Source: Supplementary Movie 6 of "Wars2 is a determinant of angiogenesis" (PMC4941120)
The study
The authors study Wars2, which encodes the mitochondrial tryptophanyl-tRNA synthetase, and ask whether it has a role in blood vessels and the heart. In zebrafish they lower wars2 by injecting one-cell-stage embryos with a morpholino that blocks translation of its mRNA.

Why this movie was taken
It belongs to a set of six time-lapse movies of live Tg(flk:EGFP) embryos: control, 0.5 ng and 1.0 ng wars2 morpholino, each as a vessel detail and a whole-embryo view. This is the whole-embryo view at 1.0 ng. EGFP marks endothelial cells, which line blood vessels; it is shown in grey, bright on black, in a single panel. Embryos were lightly anaesthetised with tricaine and held in low-melt agarose in a 96-well plate. Recording starts at 20 h post fertilization; frame interval, end time and scale are not given, and no clock or scale bar is visible in the two frames seen.

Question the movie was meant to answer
How do the trunk blood vessels develop over time in an embryo given 1.0 ng wars2 morpholino?

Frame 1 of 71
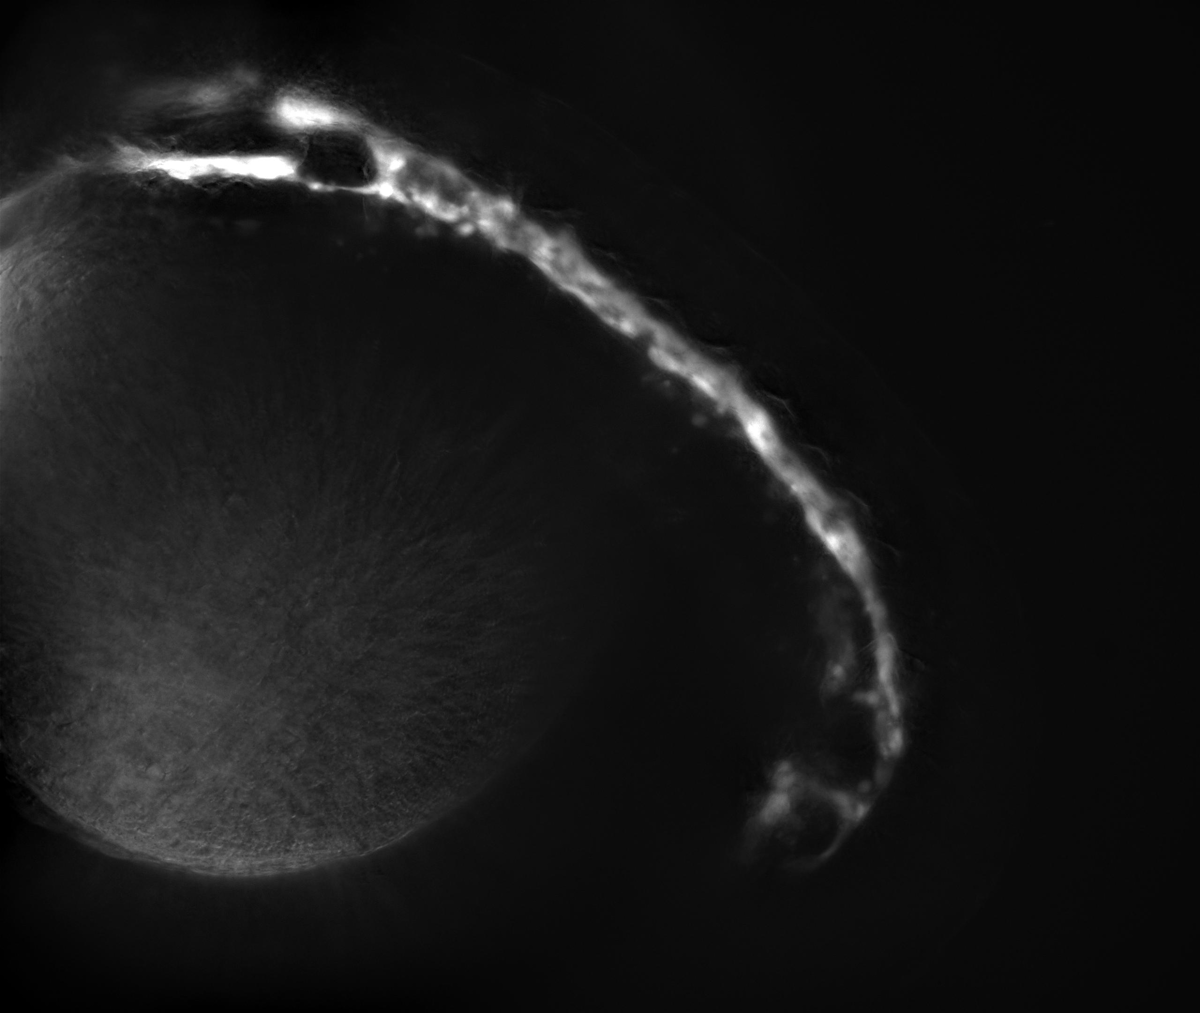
At about 20 h post fertilization, the embryo is building its first trunk vessels, and EGFP from the flk promoter shows its endothelial cells. In normal zebrafish, angioblasts gather at the midline beneath the notochord and sort into the dorsal aorta and the cardinal vein below it. Aortic cells then sprout dorsally between the somites as intersegmental vessels, which join into a dorsal longitudinal vessel.

Here the endothelium forms an almost continuous axial cord along the trunk, arching over the dim, probably autofluorescent yolk. The cord is lumpy, with no clearly separate artery and vein, and I see no convincing intersegmental sprouts. The control embryo of this series already carries about seven short sprouts in its first frame, so sprouting here is already behind, though this embryo could simply be younger. Toward the head, endothelial strands diverge around an unlabelled gap, and a bright strand lies against the yolk, perhaps a head vessel or endocardial primordium. In the curled tail, the cord thins into looser cells and loops.

Wars2 charges mitochondrial tRNA with tryptophan, which is needed to make respiratory-chain subunits encoded by mitochondrial DNA. The movie tests whether endothelium with less Wars2 can still sprout and connect. Angioblast assembly has evidently happened, but general developmental delay or morpholino toxicity could also slow the later steps.

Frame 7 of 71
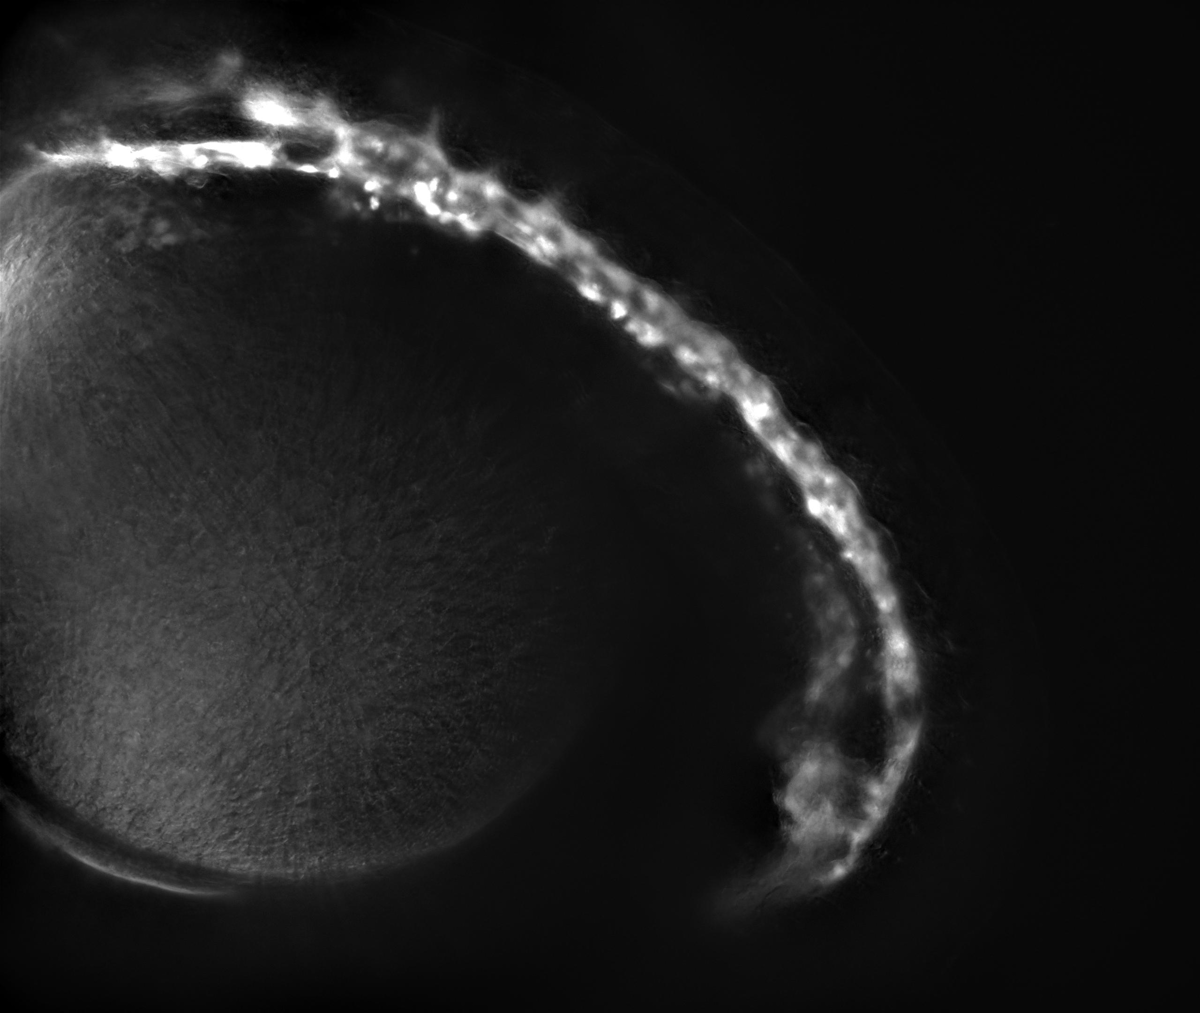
Aortic endothelium has begun sprouting despite the morpholino: short pointed processes now rise from the dorsal edge of the anterior trunk cord, the tallest nearest the head and smaller ones behind. Normal intersegmental vessels also start in head-to-tail order, usually led by a VEGF-responsive tip cell. Sprout initiation is therefore not abolished, but it is late: at the same point in its recording, the control has sprouts along most of the trunk.

The cord has also widened into a meshwork, with small bright cells gathering along its ventral side. These are probably angioblasts settling into the future vein, though some may be blood precursors, and artery and vein are still not clearly separate. In the tail, endothelial cells fill what were open loops as the tail lengthens and straightens, so growth continues.

Near the head, the gap between the endothelial strands narrows steadily, through cell convergence or embryo straightening. Faint branched cells appear over the adjacent yolk, perhaps migrating endothelium or early macrophages.

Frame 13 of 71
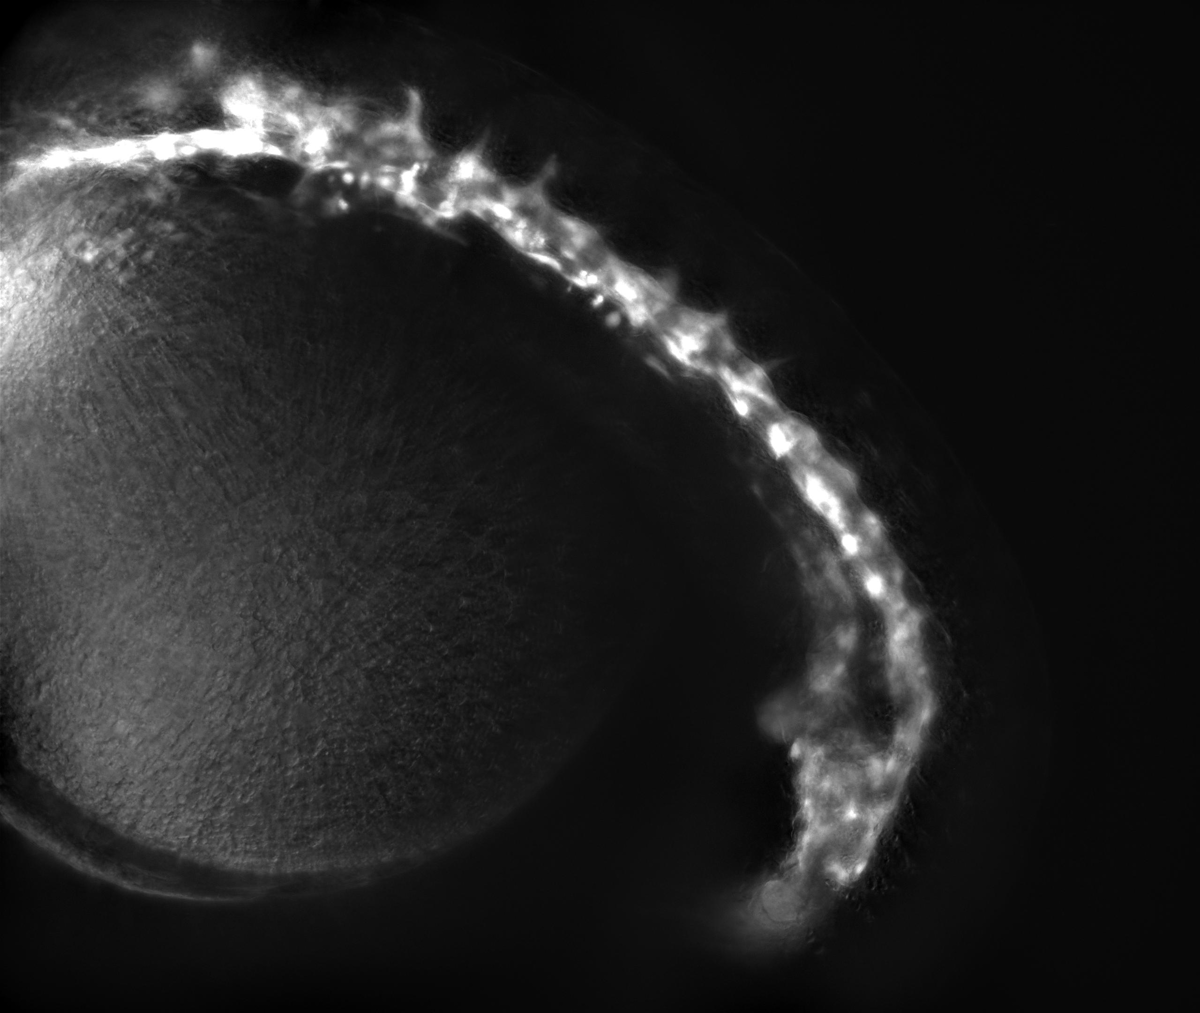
Sprouting has spread tailward along the aorta. The anterior processes have lengthened modestly, the foremost now a distinct spike, and new pointed ones have appeared about halfway along the trunk. Their fairly regular spacing fits the somite boundaries, where repulsive semaphorin-plexin signals normally confine sprouts, so this patterning looks largely intact after wars2 knockdown. All sprouts remain short, and none reaches a dorsal vessel. In the control at this stage, a taller, thicker sprout rises between nearly every pair of trunk somites, so both the start and the outgrowth of sprouts lag here.

The axial cord remains a meshwork with rounded bright cells along its ventral side, so artery-vein separation is still unresolved. In the tail, endothelial cells are knitting into a denser net, probably the early caudal vein plexus, as the tail extends, although an open gap remains between the dorsal and ventral strands just ahead of it.

Near the head, the two strands now meet, closing the earlier gap. A dark space has opened beneath them, bordered by thin labelled strands, while cells over the yolk brighten. These may be forming the common cardinal vein, though flow is not visible.

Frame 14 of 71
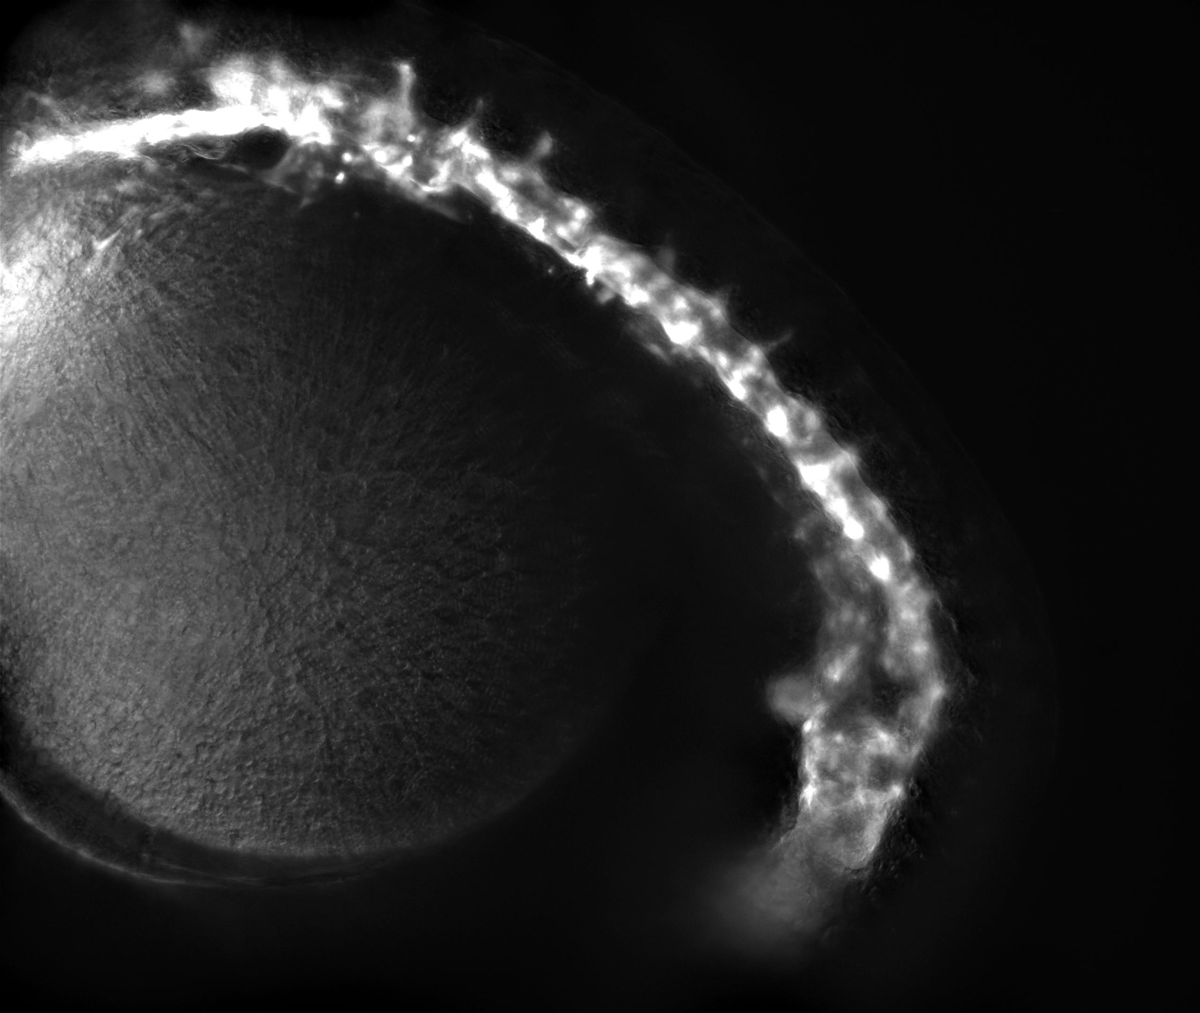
Aortic sprouts look much as they did, and the apparent changes need care because the recording was interrupted here: the whole embryo shifts and brightens in one step, and the other embryos of the series show a step at the same point. More time or a new focal plane may therefore separate this frame from the last. The foremost intersegmental sprout keeps its spike shape, the third now shows a thicker, brighter end that may be its tip-cell body, and a thin sprout farther back stands out more clearly. None has reached a dorsal vessel, and their order and spacing hold.

Along the ventral cord, fewer separate round cells are visible and, in the tail, gaps in the endothelial net look different. A new focus could explain both, so neither shows artery-vein separation or plexus remodelling.

Near the head, the dark space persists, with labelled strands spreading from its rear border onto the yolk. Over the yolk, the cell cluster has dimmed and one spindle-shaped cell is distinct. This suggests loose cells, perhaps endothelium or macrophages, rather than a forming common cardinal vein.

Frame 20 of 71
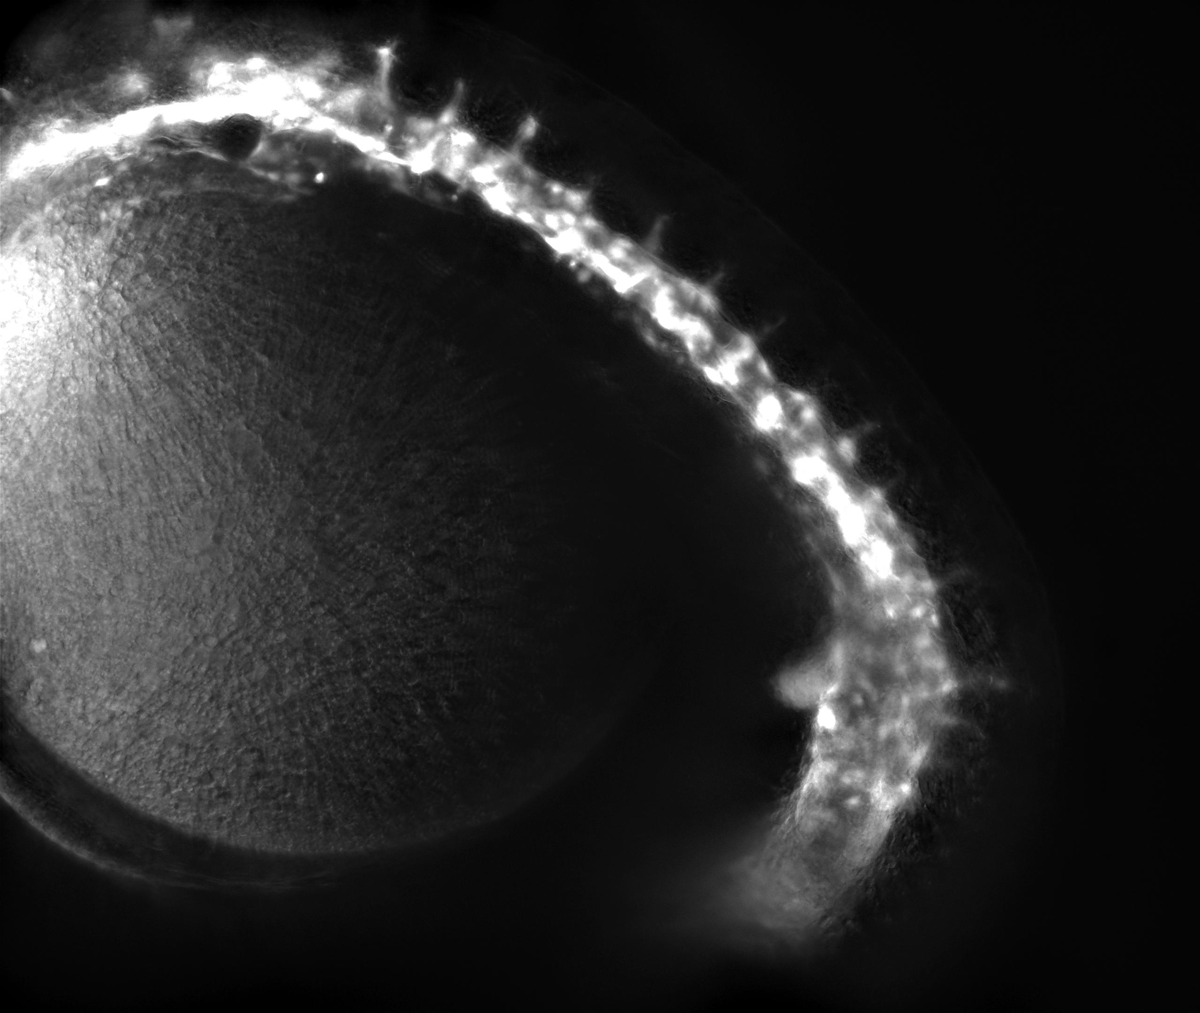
Sprouting has now reached the tail: fine processes project dorsally from the endothelium there, one clearly longer than its neighbours, and those along the mid-trunk stand out more sharply. The head-to-tail wave of sprouting is therefore still advancing. The foremost sprout has barely lengthened, but its tip has flared, as a tip cell does when extending filopodia or starting to branch. The third keeps its bulbous end. Mid-trunk sprouts have grown by roughly a fifth to a third since the recording step, but none has reached its neighbours, whereas the foremost control sprouts are already at the dorsal margin and beginning to join. This fits slow tip-cell migration as well as the late start.

Beneath the first sprouts, lumpy endothelium looks like a smoother strand continuous with the one toward the head. Cells may be aligning into a vessel wall, but the EGFP signal is now saturating there, which alone would hide the lumps. In the tail, labelled cells have filled the gap between the dorsal and ventral strands, although tail rotation could contribute.

The spindle-shaped cell on the yolk shifted and then disappeared from view, which fits a motile cell, though it may have left focus.

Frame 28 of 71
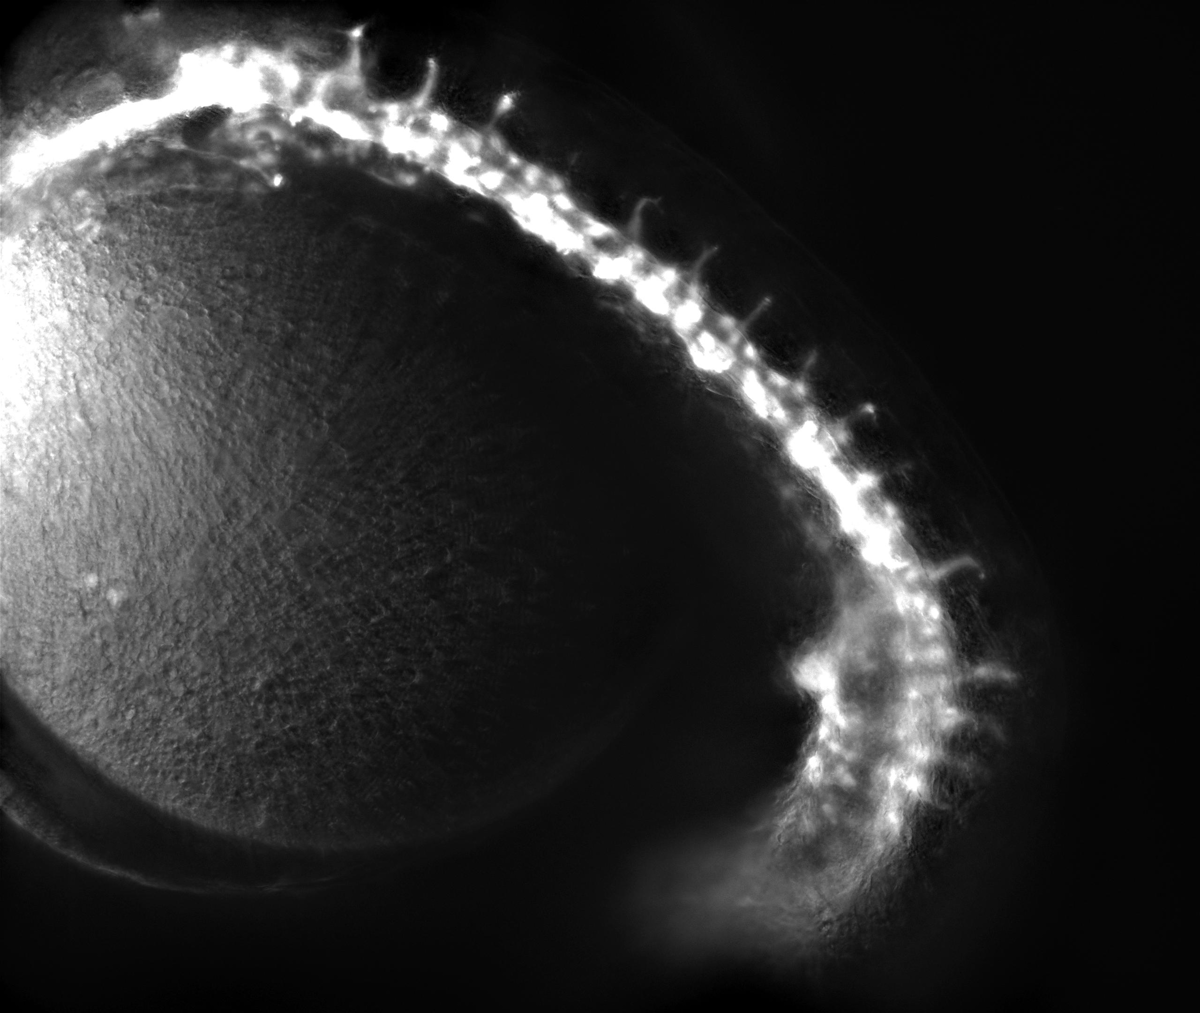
Aortic sprouts are mainly lengthening, while a few late sites are still starting. Several mid-trunk nubs have become thin stalks, those in the middle of the trunk about a fifth taller, and tail sprouts have extended clearly. In the empty segment between the third sprout and the next, a faint tip is just detectable. One mid-trunk sprout and one tail sprout hook tailward, perhaps following chevron-shaped somite boundaries, or perhaps starting to branch. The third sprout's bright end sits farther out on a thin stalk, as if the tip-cell body has advanced. The foremost sprout has barely grown.

The tallest mid-trunk sprouts span only about 40-45% of the distance from cord to dorsal margin. In the matched control, anterior sprouts have covered that distance and are fusing into a dorsal vessel. Reduced Wars2 has not blocked migration everywhere, but outgrowth falls far short.

In the tail, the region between dorsal and ventral strands dims again, so the strands may be the emerging artery and vein, or depth and tilt may have changed.

Near the head, the dark space shrinks as labelled cells gather beside it. Small round cells on the yolk moved tailward against the embryo's drift, so they are probably migrating, perhaps as early macrophages.

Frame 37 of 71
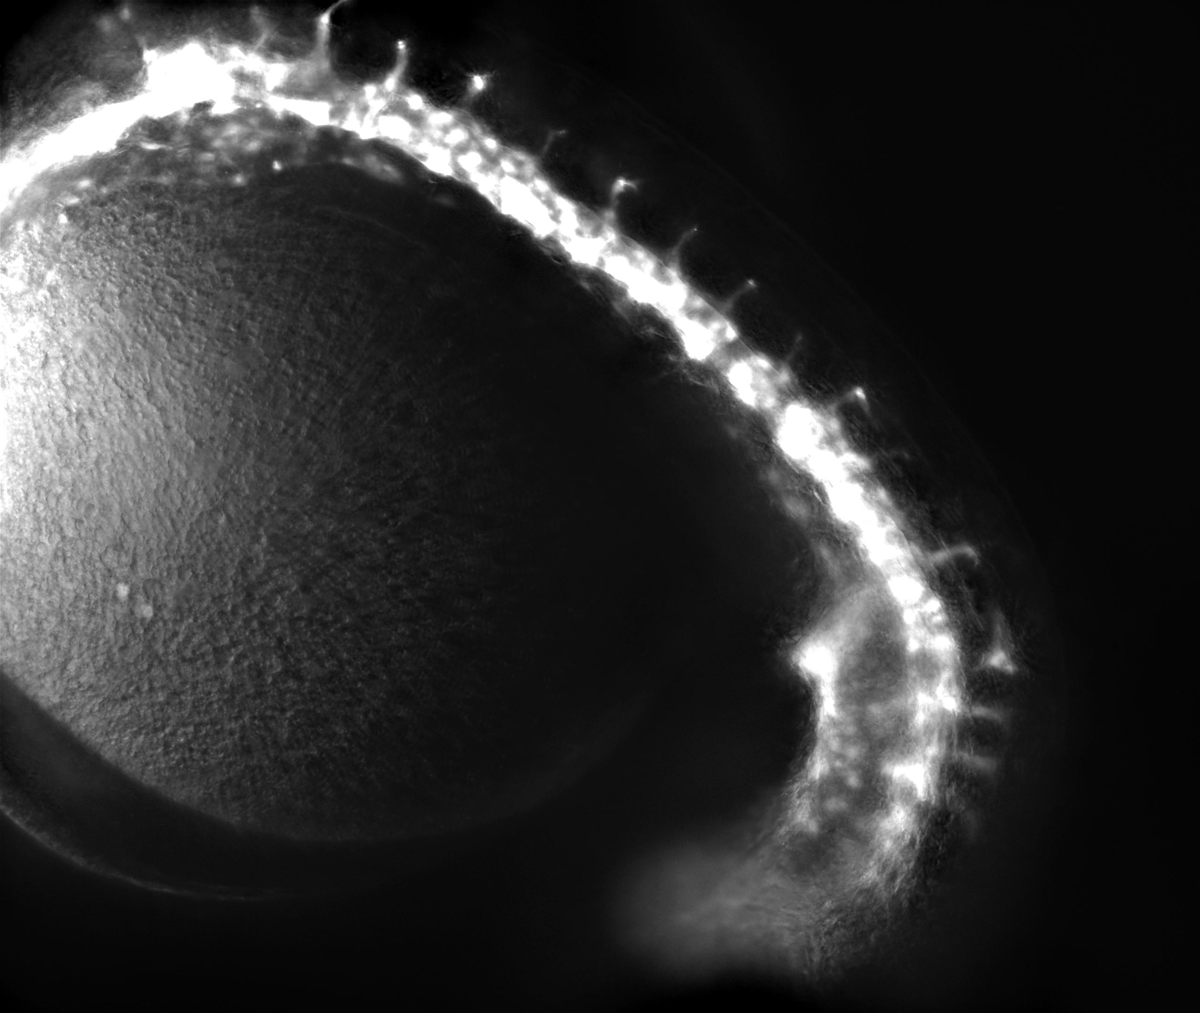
Aortic endothelium completes another delayed sprout in the trunk: the faint process between the third sprout and the hooked one has become a distinct thin stalk where a segment had been empty. It restores the regular spacing, which suggests a delayed site rather than a missing one.

Existing stalks change more at their tips than in length: mid-trunk sprouts gain little more than a tenth and still reach less than halfway to the dorsal margin. The hooked mid-trunk sprout gains a brighter, bent end. One tail sprout broadens into a branched tip, as tip cells normally do before joining neighbours into the dorsal longitudinal vessel. The foremost sprout may be extending a fine process. No sprout clearly connects, whereas the matched control has a dorsal vessel along much of its trunk. Branching capacity therefore survives wars2 knockdown while elongation remains limited.

In the tail, the dorsal strand sharpens and the dimmer centre persists, supporting two emerging vessels. Near the head, labelled cells have largely filled the dark space beneath the cord. Lumens and flow remain unresolved.

